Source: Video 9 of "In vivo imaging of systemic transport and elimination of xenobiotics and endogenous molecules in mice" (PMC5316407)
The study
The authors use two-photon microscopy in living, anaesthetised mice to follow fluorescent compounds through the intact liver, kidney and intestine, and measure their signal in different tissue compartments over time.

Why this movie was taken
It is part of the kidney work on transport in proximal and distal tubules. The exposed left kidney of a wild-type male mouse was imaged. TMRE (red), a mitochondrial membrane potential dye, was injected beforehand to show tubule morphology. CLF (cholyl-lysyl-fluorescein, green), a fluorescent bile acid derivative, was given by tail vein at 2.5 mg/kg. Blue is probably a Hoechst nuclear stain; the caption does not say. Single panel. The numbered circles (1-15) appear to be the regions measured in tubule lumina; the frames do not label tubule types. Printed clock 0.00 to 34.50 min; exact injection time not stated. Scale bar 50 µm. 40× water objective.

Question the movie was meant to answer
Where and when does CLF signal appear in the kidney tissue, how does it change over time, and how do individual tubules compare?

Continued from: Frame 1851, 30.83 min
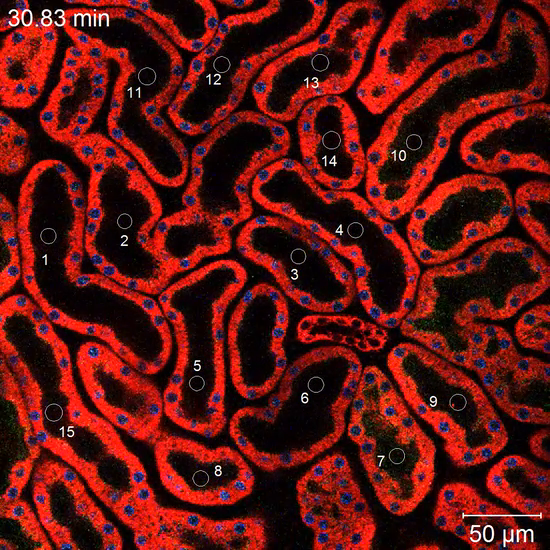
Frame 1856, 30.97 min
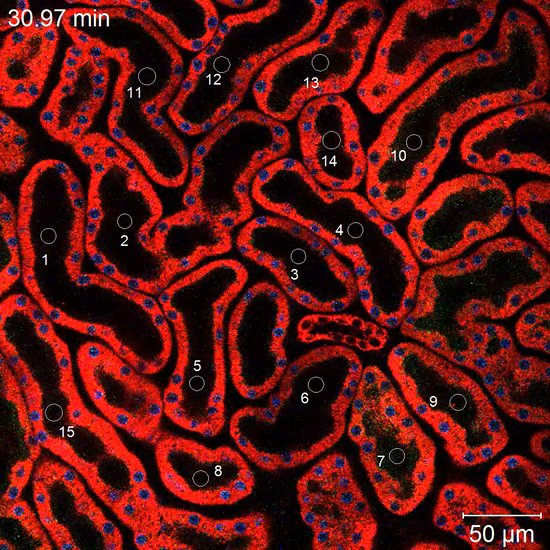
The tubules have not changed physiologically in these eight seconds; a small step in focal plane accounts for what differs. Individual nuclei in the walls of 1, 4 and 9 brighten or fade while the tubule outlines hold. The section moves too little to reopen the link between 2 and its neighbouring bend, and the lower lumen of 15 stays in pockets.

The thin-walled distal or collecting candidate is the most informative: its round TMRE-poor spaces now sit more along its edges, beside a slightly clearer central lumen. That arrangement suits unstained nuclei within the wall, although it does not prove their identity. No CLF is visible inside.

The faint haze stays in 7, 10 and the irregular tubule right of 4, while capillary gaps and 1 to 5 stay nearly dark, so no new CLF delivery or concentration is visible. TMRE retention shows the epithelium remains energised.

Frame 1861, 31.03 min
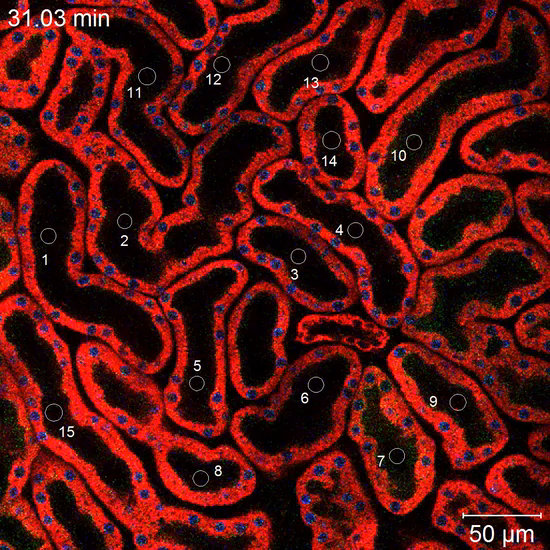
The tubules have not changed physiologically in these four seconds; a larger step in focal plane, probably another refocus, has cut many of them nearer their midlines. The pockets of 15 rejoin into one channel, the profile between 15 and 5 opens wider, and 2 connects with its neighbouring bend again. This return, at several tubules at once, again argues against contraction or obstruction.

The thin-walled distal or collecting candidate loses its cluster of ringed spaces and shows an open lumen with scalloped edges. Several scallops now appear to open directly into the lumen, so I was too confident that the spaces were unstained nuclei: some may be luminal recesses between bulging cells, although a very thin apical rim over nuclei could go unresolved.

Faint haze remains in 7, 10 and the irregular tubule right of 4, while capillary gaps and the candidate's lumen stay dark. No new CLF delivery or concentration is visible, and retained TMRE shows the epithelium is energised.

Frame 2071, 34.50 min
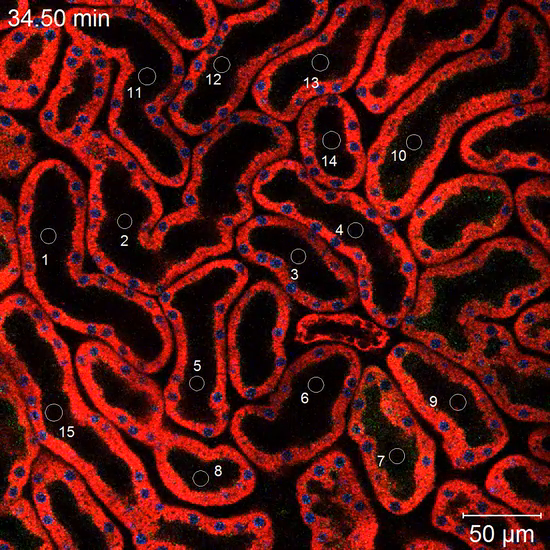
The kidney ends the recording with most of its retained CLF draining away. Over these 3.5 minutes the apical signal slips further in 10 and the irregular tubule right of 4, 9 has returned close to its starting level, and 7 has lost very little. The peritubular capillary gaps stay dark and 1 to 5 remain nearly empty.

The section is steadier, and a last refocus restores it: 2 stays open to its neighbouring bend and 15 stays one channel, so the tubules show no contraction or obstruction. TMRE retention shows the epithelium is still energised after about half an hour.

Overall, CLF crossed this tissue as a brief plasma pulse, entered the early lumina within seconds as dilute filtrate, and then lingered at the apical edges and in the walls of other tubules, which loaded and cleared in turn over minutes. Albumin binding and liver uptake probably left little to filter. The thin-walled distal or collecting candidate never visibly filled, although one unconfirmed segment cannot exclude concentration farther downstream.

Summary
Cortical tubules, probably mostly proximal, reabsorb filtrate across a mitochondria-rich epithelium, while peritubular capillaries carry blood between them. At 0.00 min the walls were loaded with TMRE and CLF had not arrived. CLF reached the capillaries at 0.27 min and peaked at 0.33 min. Filtrate carrying about a fifth of the capillary signal then filled lumina in order: 1, 2, 6 and 14 first, then 3, 5 and 11, then 12, then 4 and 13 by about 0.67 min, and the profile above 10 by about 0.9 min. Capillary signal fell to about a sixth of its peak by 2.74 min and about 4% by 5.87 min, and the early lumina emptied with it. Albumin binding probably limited filtration and liver uptake probably cleared the dye, but neither was visible. Other tubules retained CLF near their apical edge and in their walls, and did so in turn: 8 peaked at about 2 min, 15 at about 3 to 5, 9 at about 5 to 10, 10 and the irregular tubule right of 4 at about 13 to 20, and 7 at about 20 to 25 min. All then declined, 7 least. No lumen concentrated CLF strongly. TMRE retention shows the epithelium remained energised. Apparent closing and reopening of lumina came from focal drift and refocusing, since several tubules changed together within seconds.

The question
The movie answers much of it. CLF appears in blood first, in early lumina within seconds, and at the apical edges and in the walls of later tubules over minutes. Tubules 1 to 6 and 11 to 14 carry a brief dilute pulse and return to near their starting level; 7 to 10, 15 and the irregular tubule load late. At its maximum the wall of 7 carries about 30% more CLF-channel signal relative to TMRE than at the start, while that of 1 is unchanged or slightly lower. These gains are small, and they come on top of native fluorescence, so exact amounts are uncertain. The order of filling argues for filtration as the main entry; trace secretion cannot be excluded. Proximal and distal handling cannot be compared, because segments are unlabelled and the one distal or collecting candidate stayed dark. In the authors' dextran movie (Video 10), some lumina fill very brightly by about 1 to 2 min; nothing comparable happens here with CLF.

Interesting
1. Loading and clearing pass from tubule to tubule over some 20 minutes, far slower than the filtrate itself. CLF may bind the apical surface, detach and bind again downstream, or be taken up and released; segment-specific uptake could look similar. In the authors' other CLF movie (Video 7) some tubules also gain apical signal after the plasma pulse. Another fluorescent bile acid gathered at the luminal face of tubule cells and then entered some of them through ASBT, but CLF is reported to use OATPs and MRP2 and not ASBT (PMC11579514). In mice, filtered proteins also give a delayed second wave, with fragments released from S1 cells and reabsorbed in S2 (PMC9522658). Confidence in the staggered timing is fairly high, in the mechanism low. Segment markers and transporter blockers would test it.

2. The thin-walled tubule between 3 and 6 holds TMRE in patches, lacks obvious nuclear stain and has a scalloped lining. It may be a distal or collecting segment: the related dye TMRM favours those (PMC8988037). A TMRE-bright profile with similar dark round spaces in Video 10 never visibly fills with dextran either, so a dark interior says little about CLF handling. I am confident that it differs, but only moderately confident of its identity. Segment markers in the same tissue, with nuclei stained again after fixation, would test both.

3. Tubule 2 repeatedly joins its neighbouring bend and the larger tubule above, and 2 and the larger tubule filled together at 0.33 min. Some profiles therefore probably share one nephron and are not independent samples. Confidence is fairly high. Three-dimensional tracing would confirm it.

